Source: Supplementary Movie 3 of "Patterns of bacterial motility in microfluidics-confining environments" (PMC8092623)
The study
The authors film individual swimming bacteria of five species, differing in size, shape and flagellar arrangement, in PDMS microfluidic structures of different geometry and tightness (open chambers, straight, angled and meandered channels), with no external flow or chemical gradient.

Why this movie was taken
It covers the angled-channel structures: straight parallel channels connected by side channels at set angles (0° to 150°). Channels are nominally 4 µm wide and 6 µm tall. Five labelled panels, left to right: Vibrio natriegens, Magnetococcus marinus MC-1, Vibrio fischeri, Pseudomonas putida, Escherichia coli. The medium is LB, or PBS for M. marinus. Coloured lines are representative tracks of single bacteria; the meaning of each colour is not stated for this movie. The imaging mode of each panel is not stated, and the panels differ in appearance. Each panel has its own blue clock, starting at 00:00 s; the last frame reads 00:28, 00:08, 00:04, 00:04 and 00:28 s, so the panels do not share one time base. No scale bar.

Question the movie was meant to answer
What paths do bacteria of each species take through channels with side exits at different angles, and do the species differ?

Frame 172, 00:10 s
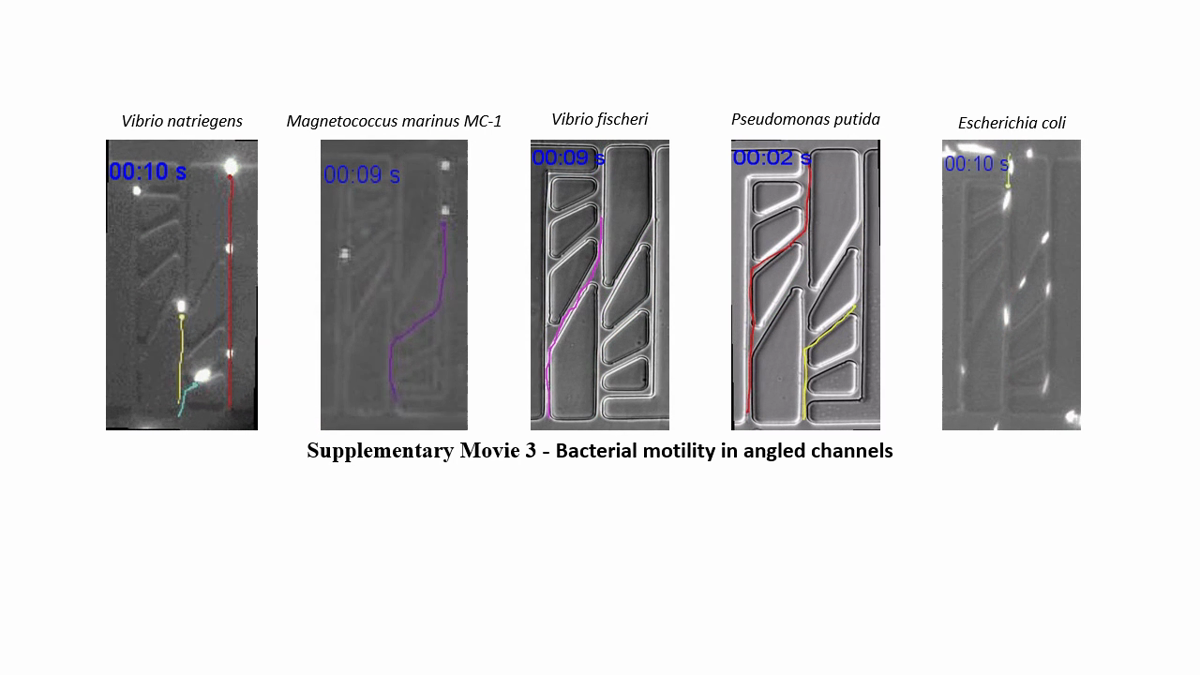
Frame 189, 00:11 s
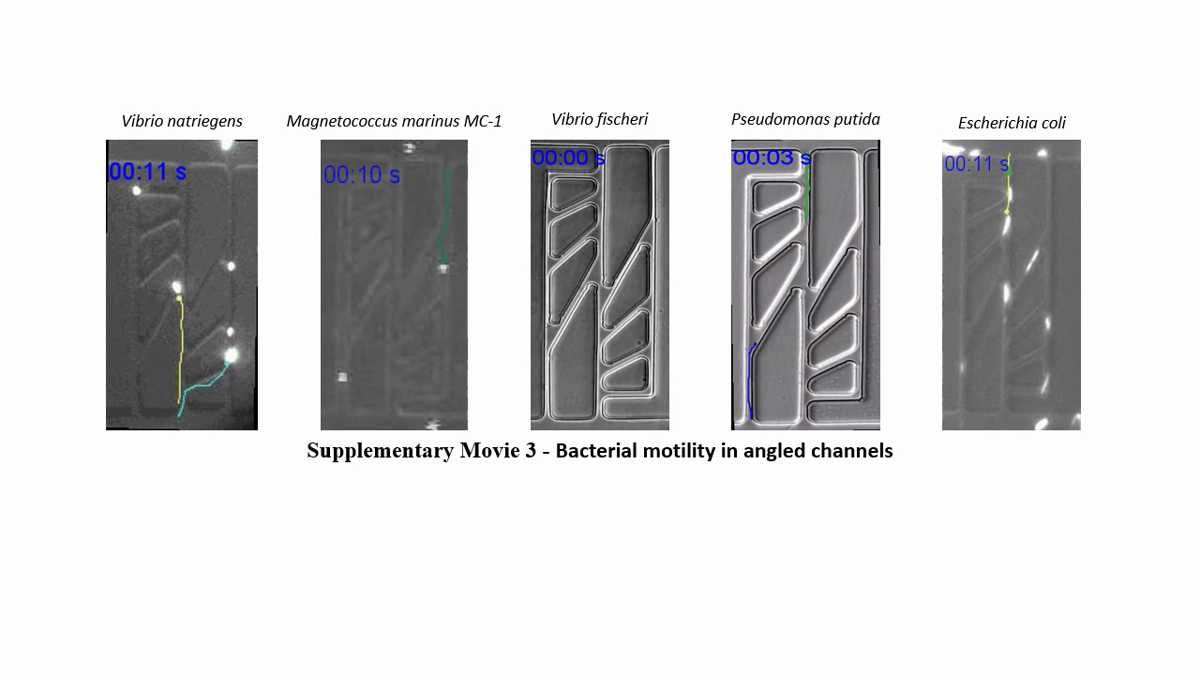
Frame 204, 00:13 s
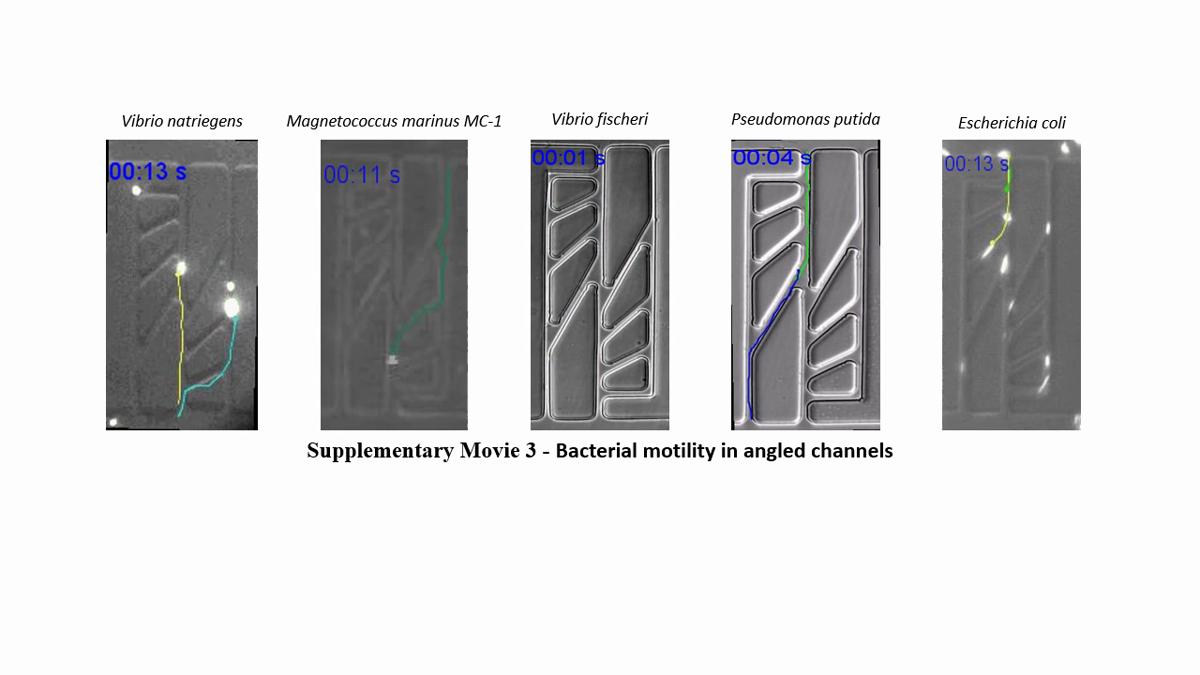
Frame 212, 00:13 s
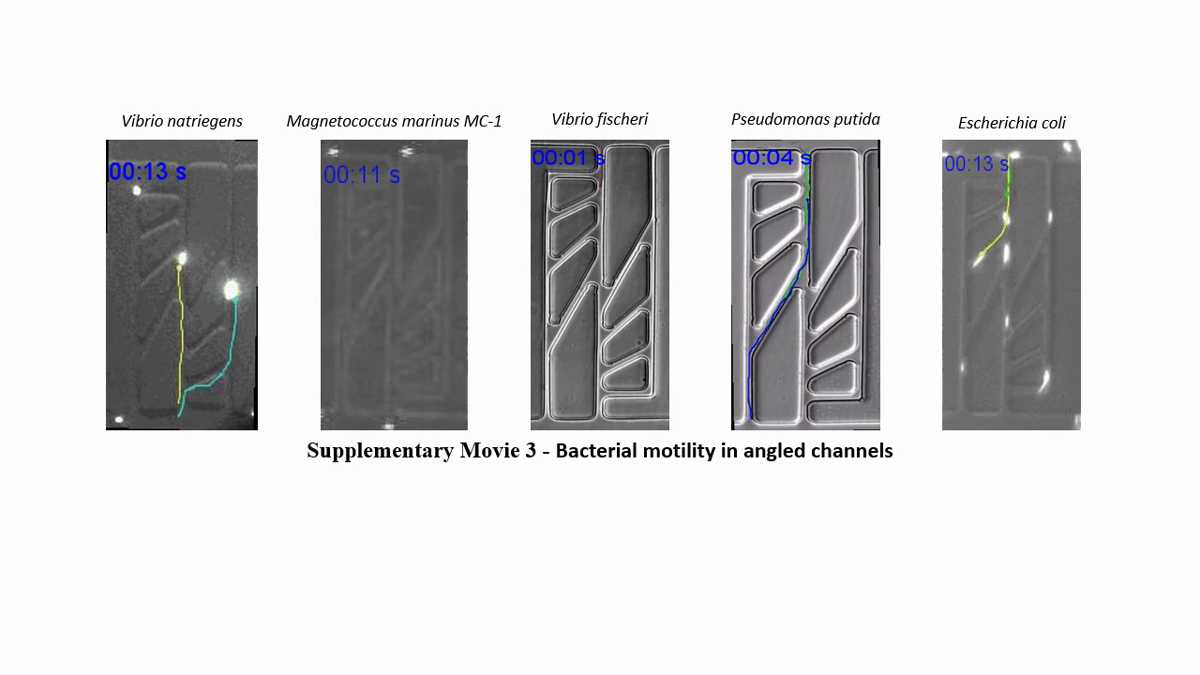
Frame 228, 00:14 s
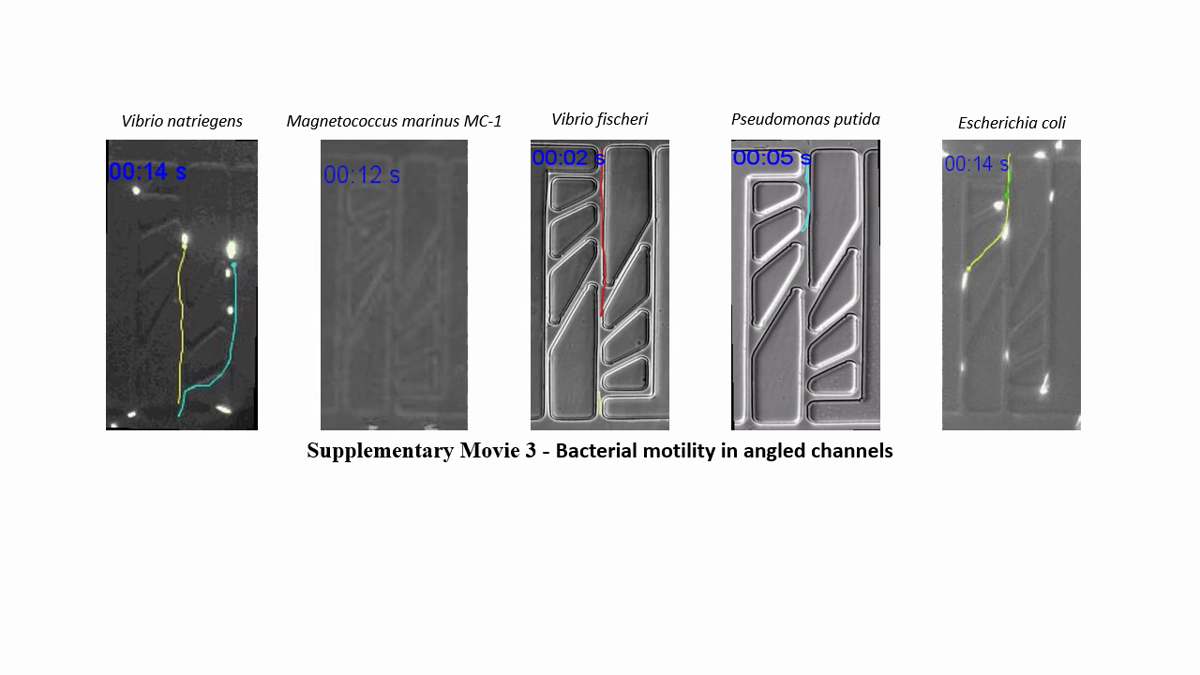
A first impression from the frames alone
M. marinus reverses in mid-channel and leaves at nearly its arrival speed. Seen: an unmarked cell climbs toward the clock end until about frame 172, then is displaced the opposite way by frames 181 and 189. Its step per frame is about the same before and after, and no partner is visible. Known: free MC-1 can reorient within milliseconds. Inference: preserved speed suggests a rapid, complete change in thrust direction rather than a slow wall-scraping turn. The nearby passage edge may have triggered it.

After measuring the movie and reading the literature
One magnetic bacterium turns back mid-channel without slowing
One Magnetococcus marinus cell (of about 14 passages seen by eye in this panel) turned back inside a 4 µm channel with no visible partner or blockage, within roughly 0.02-0.09 s, and left at its arrival speed; it is one example of the U-turns the paper already counts for this species, and what made it turn is untested.

Untested first: what made the cell turn, and whether it reversed thrust or flipped its body, cannot be decided from this movie. What is seen is one event, among about 14 passages counted by eye.

A Magnetococcus marinus cell in the left outer channel swims toward the clock end, turns back part-way and leaves the way it came. The cell is found in every frame from 156 to 192 and its kymograph is a clean V. Its speed is 10.1 px/frame up and 10.0 back. Corrected for a resampling pattern shared by neighbouring cells, the ratio is 1.01 (0.99-1.03).

It is one cell: no second blob appears in the channel or side passages, although the same method detects a much fainter cell elsewhere. Cells passed the same point at frames 109-110 and 134 without stopping. A panel-wide cue is unlikely but not as cleanly excluded as I first wrote: two cells in the right channel merge into one blob at frame 175. Their distinct speeds run straight through the merge, which favours crossing.

Two details of the first reading change. The turn is at frames 174-175, beside solid wall, roughly 4 µm short of the next opening. A trigger by the opening cannot be tested with one event.

The mechanism is only partly supported. The two legs leave about 54 ms for the turn (21-87 ms), part of which may be exposure blur. The source tick has an alias, but the uncorrected fit gives a similar 48 ms. This disfavours a long scraping turn, but it is not the millisecond turn known from free cells, and a quick body flip would take about as long (inference). The authors themselves propose pinning and vertical flipping, for 2 µm channels.

In Movie S2, two of two in-channel turn-backs follow about 0.4 s of contact with a stuck cell, and both cells leave at about arrival speed. Preserved speed is therefore not special to the unobstructed case. No partner-free turn stood out there. S1 and S4 were not tracked.

The paper reports U-turns as a class, about 4-5% at 4 µm in linear channels; Figs. 5 and S15 show no such turn in angled channels, but Fig. S16 was not opened. Free MC-1 reorients in 2.5-5 ms, usually by about 90 degrees. This is a real, measured single example of a known behaviour.

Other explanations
1. Two cells exchanging at an opening: no second cell to the detection limit, constant brightness before and after, apex beside solid wall. <0.03.
2. Circling through a passage: x stays in the channel. <0.02.
3. Mirrored playback: the left cell's V is mirror-like, but the right-channel cells are not mirrored about frame 174.5 (y=101.5 at frame 170 against 82.1 and 18.6 at frame 179). <0.01.
4. Panel-wide cue (magnetic flip or flow): measurement against my rejection: two right-channel cells merge into one blob at frame 175, just when the left cell turns, so by position alone they could have turned too. Against the rival: the fast climber and the slow descender keep their speeds through the merge (about 6 and 3.5 px/tick), and the authors' overlays run straight through. The field was not measured. ~0.04.
5. Obstacle: other transits crossed y=111 at frames 109-110 and 134 without stopping and no static bright spot is in the channel. A transient or non-scattering obstacle is not excluded. ~0.05.
6. Slow wall-scraping turn: longer than ~90 ms disfavoured; a fast steric pin-and-flip in the 6 µm height is not excluded.
7. Trigger by the opening edge: not testable with n=1; other cells passed that opening without turning.

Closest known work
Nearest: PMC7010408 (opened, passages): free MC-1 reorients in 2.5-5 ms, path parameters unchanged, mean turn 94±39 degrees; differs in being unconfined, 100-500 µm/s, rarely a full reversal. And PMC8092623 (opened; source): same species and device type, U-turn fractions in linear channels. What is left as new: kinematics of one turn in an angled-channel device (speed ratio, upper limit on duration), n=1.
PMC9365388 (opened, passages): MSR-1 in microtraps reverses rarely (~0.5 per s), with no dependence on wall distance; other species and geometry.
PMC7175107 (opened, passages): review; the relative MO-1 goes backward on meeting obstacles; here none is seen.
PMC12045620 (opened, passages): obstacle channels, reversals rare in M. gryphiswaldense.
PMC7214458 (abstract in search only): E. coli stable axial swimming in narrow channels.

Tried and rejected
Synchronous turning of the right-hand cells: at frame 175 they merge, so identity rests on speed and the authors' overlays; judged a crossing. Mirrored playback rejected on positions. A check's tick fit used the wrong column and is discarded; its tracking of the purple cell failed after two frames; a check replaces both. The panel loops near frame 301, so later frames are not independent. Not run: tracking of S1 and S4, a rigorous passage count, and a test of opening-edge triggering (needs many events).

